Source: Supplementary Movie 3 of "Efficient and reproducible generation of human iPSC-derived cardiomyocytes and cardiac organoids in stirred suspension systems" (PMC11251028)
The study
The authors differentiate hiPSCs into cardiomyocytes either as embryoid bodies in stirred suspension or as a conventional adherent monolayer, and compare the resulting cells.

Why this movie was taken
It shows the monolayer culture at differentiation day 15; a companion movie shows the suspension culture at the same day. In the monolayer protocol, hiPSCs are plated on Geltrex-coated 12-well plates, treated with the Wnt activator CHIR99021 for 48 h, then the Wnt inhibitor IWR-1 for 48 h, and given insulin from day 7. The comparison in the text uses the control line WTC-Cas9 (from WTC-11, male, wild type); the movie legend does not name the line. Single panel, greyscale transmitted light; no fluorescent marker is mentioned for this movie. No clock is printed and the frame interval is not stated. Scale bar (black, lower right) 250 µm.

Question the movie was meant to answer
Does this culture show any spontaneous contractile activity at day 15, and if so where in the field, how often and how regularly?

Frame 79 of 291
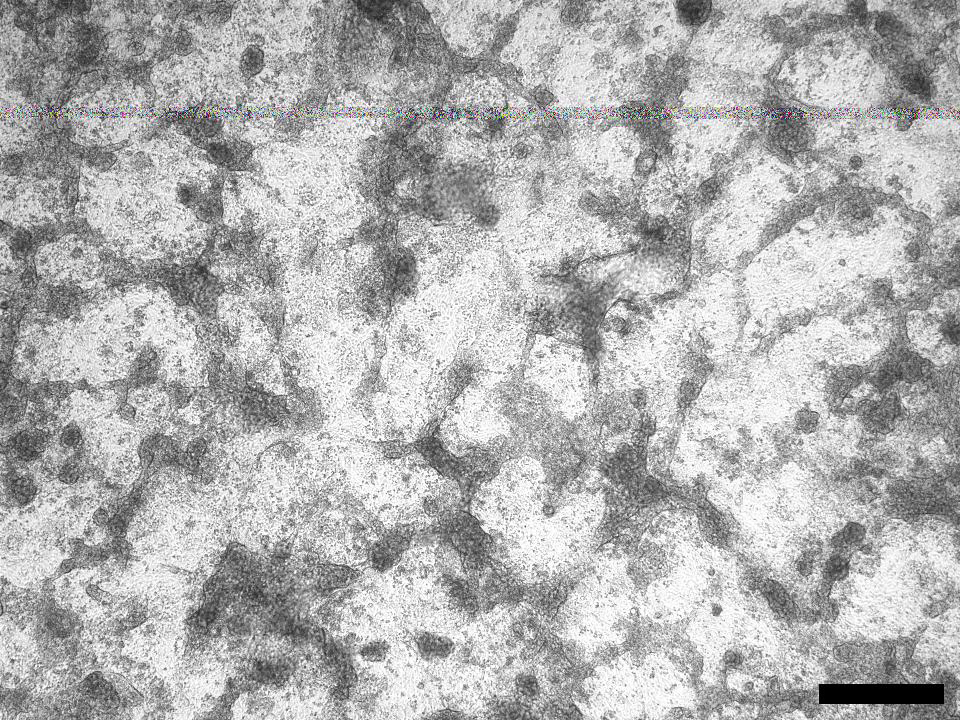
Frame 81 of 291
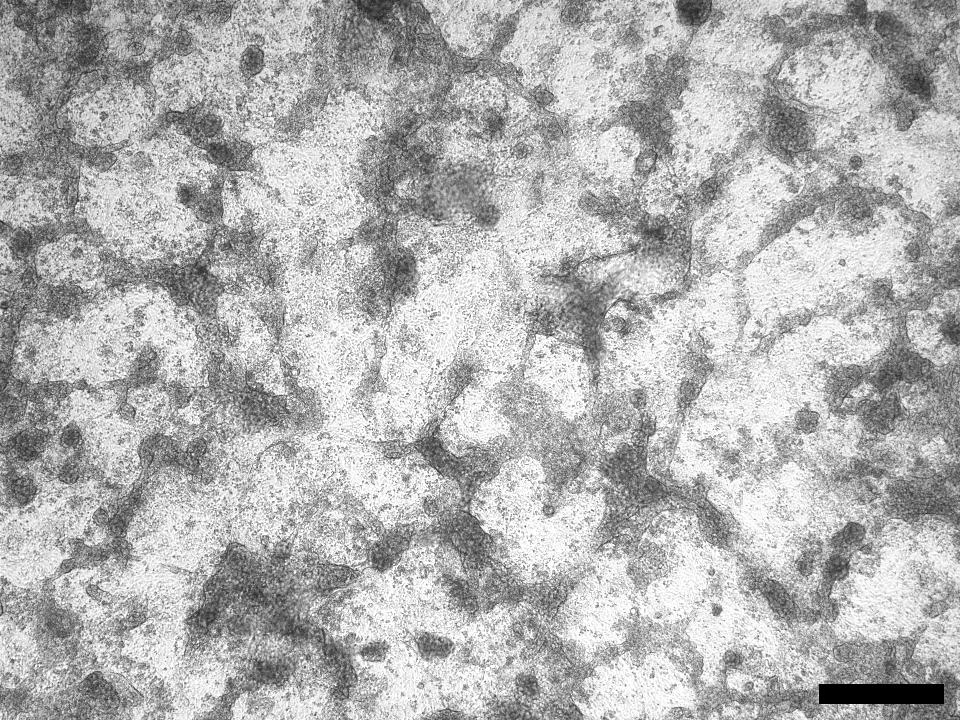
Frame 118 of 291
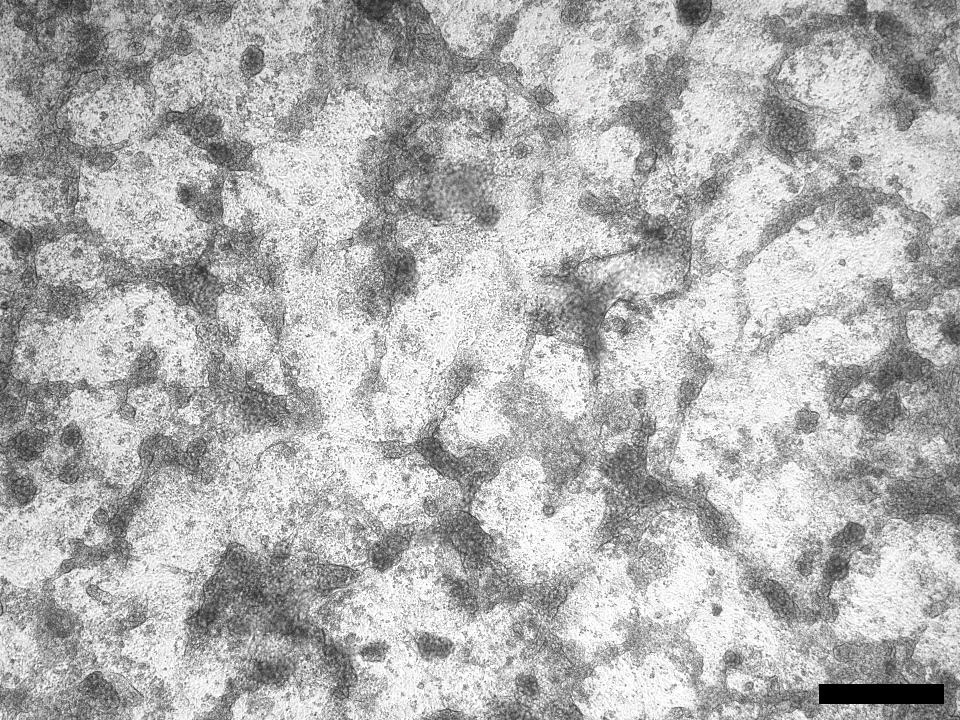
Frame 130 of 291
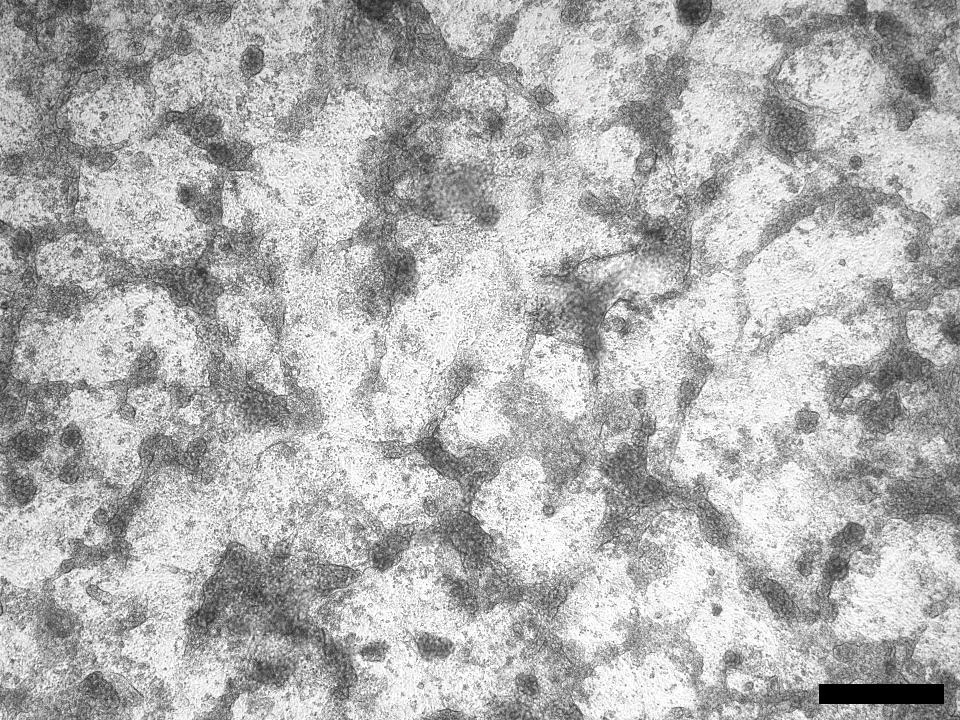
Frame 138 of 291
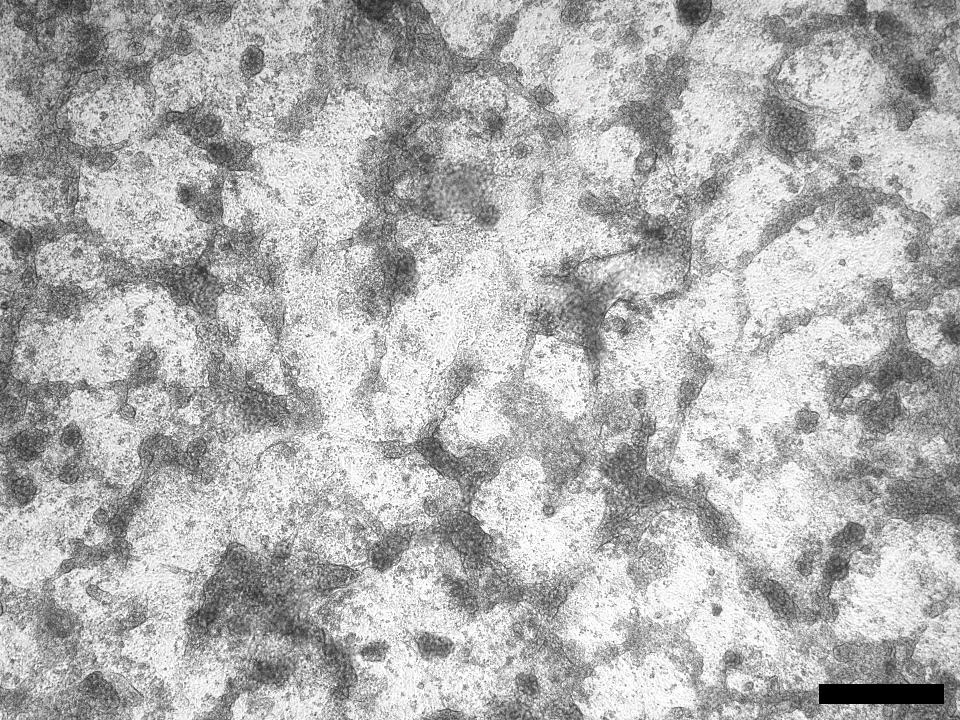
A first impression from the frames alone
Activation order reverses, possibly when the curved-cord input drops out. The usual order is curved cord, strand, lifted cord, patch (68 to 75, 155 to 165, 181 to 190). It is reversed near 95 to 107, 122 to 127 and 281 to 289, and the last case has almost no repeated images. On the extrapolated far-end grid, the reversals beginning near 95 and 281 each follow a far-end beat that did not reach the strand (near 84 and 264). A patch-side source could therefore act as a backup that captures the group when the first input fails. Drops near 17 and 197 were not rescued, so the backup is unreliable. Competing pacemakers are a known cause of such reversals, but this switching rule is my inference from few events.

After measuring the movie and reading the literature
Two wave paths, not a backup pacemaker
In one film of lab-grown heart muscle, neighbouring strips contracted in reversed order on 3 of 10 shared beats, and timing suggests, without proving, that one shared rhythm reached them by two slow, beat-skipping routes rather than that a reserve pacemaker switched on.

Two things are missing. Nothing here records voltage or tests a cause by pacing or cutting, and no other movie of the paper can serve as a repeat. What follows is motion timing in one field.

The first reader saw that strips in the centre of this day-15 heart-muscle sheet usually contract in the order curved cord, strand, lifted cord, patch, but sometimes in reverse, and proposed that a reserve pacemaker near the patch takes over when the usual input fails.

The reversal is real. The patch leads the lifted cord in 3 of 10 shared beats (about 94, 120 and 280), and one more patch beat never reaches the cord. The order holds at three onset thresholds. The case at 94 is blurred by repeated frames; the other two are not.

The failing input is real too. The far end beats every 22.67 frames; its delay to the strand grows until a beat is lost, four times in twelve. Both reversed runs start after a loss, but only two of four losses are followed by one.

The backup source is the weak part. A region at the top edge moves before the patch body in 11 of 11 patch beats, so the patch is not the earliest site. In 7 cord-first beats, contraction crosses the patch from the cord side in 2, from the opposite side in 3 and nearly together in 2, so the usual order is often not one chain. Patch-first beats come 20-26 frames after the last, with no waiting period. Upper-left tissue keeps the far-end rhythm beat for beat; its delay to the top edge drifts from 11 to 15 frames, one beat is lost, and it restarts near 10.6.

My reading, at about 0.6, is one rhythm arriving by two weak routes. When the right-hand route drops, the patch's wave meets the cord unopposed; when both drop, the centre pauses.

Several results pull the other way. The top-edge delay does not rise evenly. Only two of its drops were filmed, and both coincide with strand drops. Phase-locking tests give p of 0.012 to 0.035, related and uncorrected, and the locking could be inherited from cord beats. Two strand delays are too short for a simple restart. A left-hand group with six scattered beats is unexplained. A weakly entrained pacemaker beyond the top edge stays possible (about 0.27).

The paper uses this movie only for beat rate; its text, Fig. 1, Supplementary Fig. 1 and the supplement passages read say nothing of activation order. The nearest paper opened shows ratio coupling and a lengthening delay between grafted human tissue and rabbit heart. This is a new case of familiar heart-cell behaviour.

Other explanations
1. A local pacemaker at or beyond the top edge, free or weakly entrained, that captures the group when the first input fails (nearest to the first reader). For: patch first at 94, 120, 280; its 20-26 frame intervals also suit an intrinsic rate near 23; restarts close to cord beats could be resets. Against: it is silent in the two cycles where a backup was needed; grid locking; long latencies before both pauses. In either case the source is upstream of the patch (top edge first in 11 of 11). About 0.27.
2. Re-entry or echo through cord, patch and top edge. For: intervals resemble the driver's. Against: the top edge precedes the patch body in 11 of 11, and in the two beats where the patch was entered from the cord side it moved about 1 frame after the cord and before the patch. Not tested by any intervention. About 0.06.
3. Artefact of lost frames or passive pulling producing the reversals. For: the 94 case sits in a jump; the upper clump is tugged at low amplitude at 145. Against: 120 and 280 lead by 4-6 frames, and the same measurement gives a stable far-end to upper-right delay (about 6-7 frames) in 11 of 12 beats, the exception being the gap at 197. About 0.07.

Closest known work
Nearest: PMC12477673 (opened): hiPSC-CM tissue grafted on rabbit heart, entrained at 2:1-4:1, with a Wenckebach-like lengthening delay in at least one preparation. Same: driver-follower ratios and lengthening delay in human iPSC heart cells. Differs: graft and host, one link, no reversal of order.
PMC12900431 (opened): locking ratios of paced hiPSC-CM spheroids; cites Diagne 2023 on two competing sources, which I could not find in the search and did not read. Differs: imposed stimulus, no spatial paths.
PMC5339708 (opened): pluripotent-cell monolayer on electrodes, origin stable over 20 min, shifting over days. Differs: no beat-to-beat change.
PMC4452796 (opened): rat monolayers with up to 3 alternating initiation sites. Same: changing initiation; it favours rival 1 as a common cause.
PMC3123623 (opened): fibroblast bridges slow conduction. Differs: no dropped beats in passages read.
PMC9135279 (opened): tool for pacemaker translocations. PMC13405318 (opened): cluster beat analysis.
Left as new: only the combination, in one unpaced monolayer, of two drop-prone inputs whose relative timing sets the order. Wenckebach block and fusion beats are established knowledge.

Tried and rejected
Looped movie: a recurrence near 181 frames suggested it, but the left group (beats at 19, 81, 126, 165, 197, 233) does not repeat at that lag.
Re-entry: disfavoured on top-edge timing, not excluded.
Escape-beat backup: disfavoured because patch-first beats come at ordinary intervals.
Movie 4 as replicate: looped and too coarse.
Fully independent paths: not claimed, since both top-edge drops fall on strand drops.
Seconds: not attempted, no clock.
Tests needed and not possible here: voltage or calcium map, longer even-rate recording, pacing or cutting of one path, a second culture.

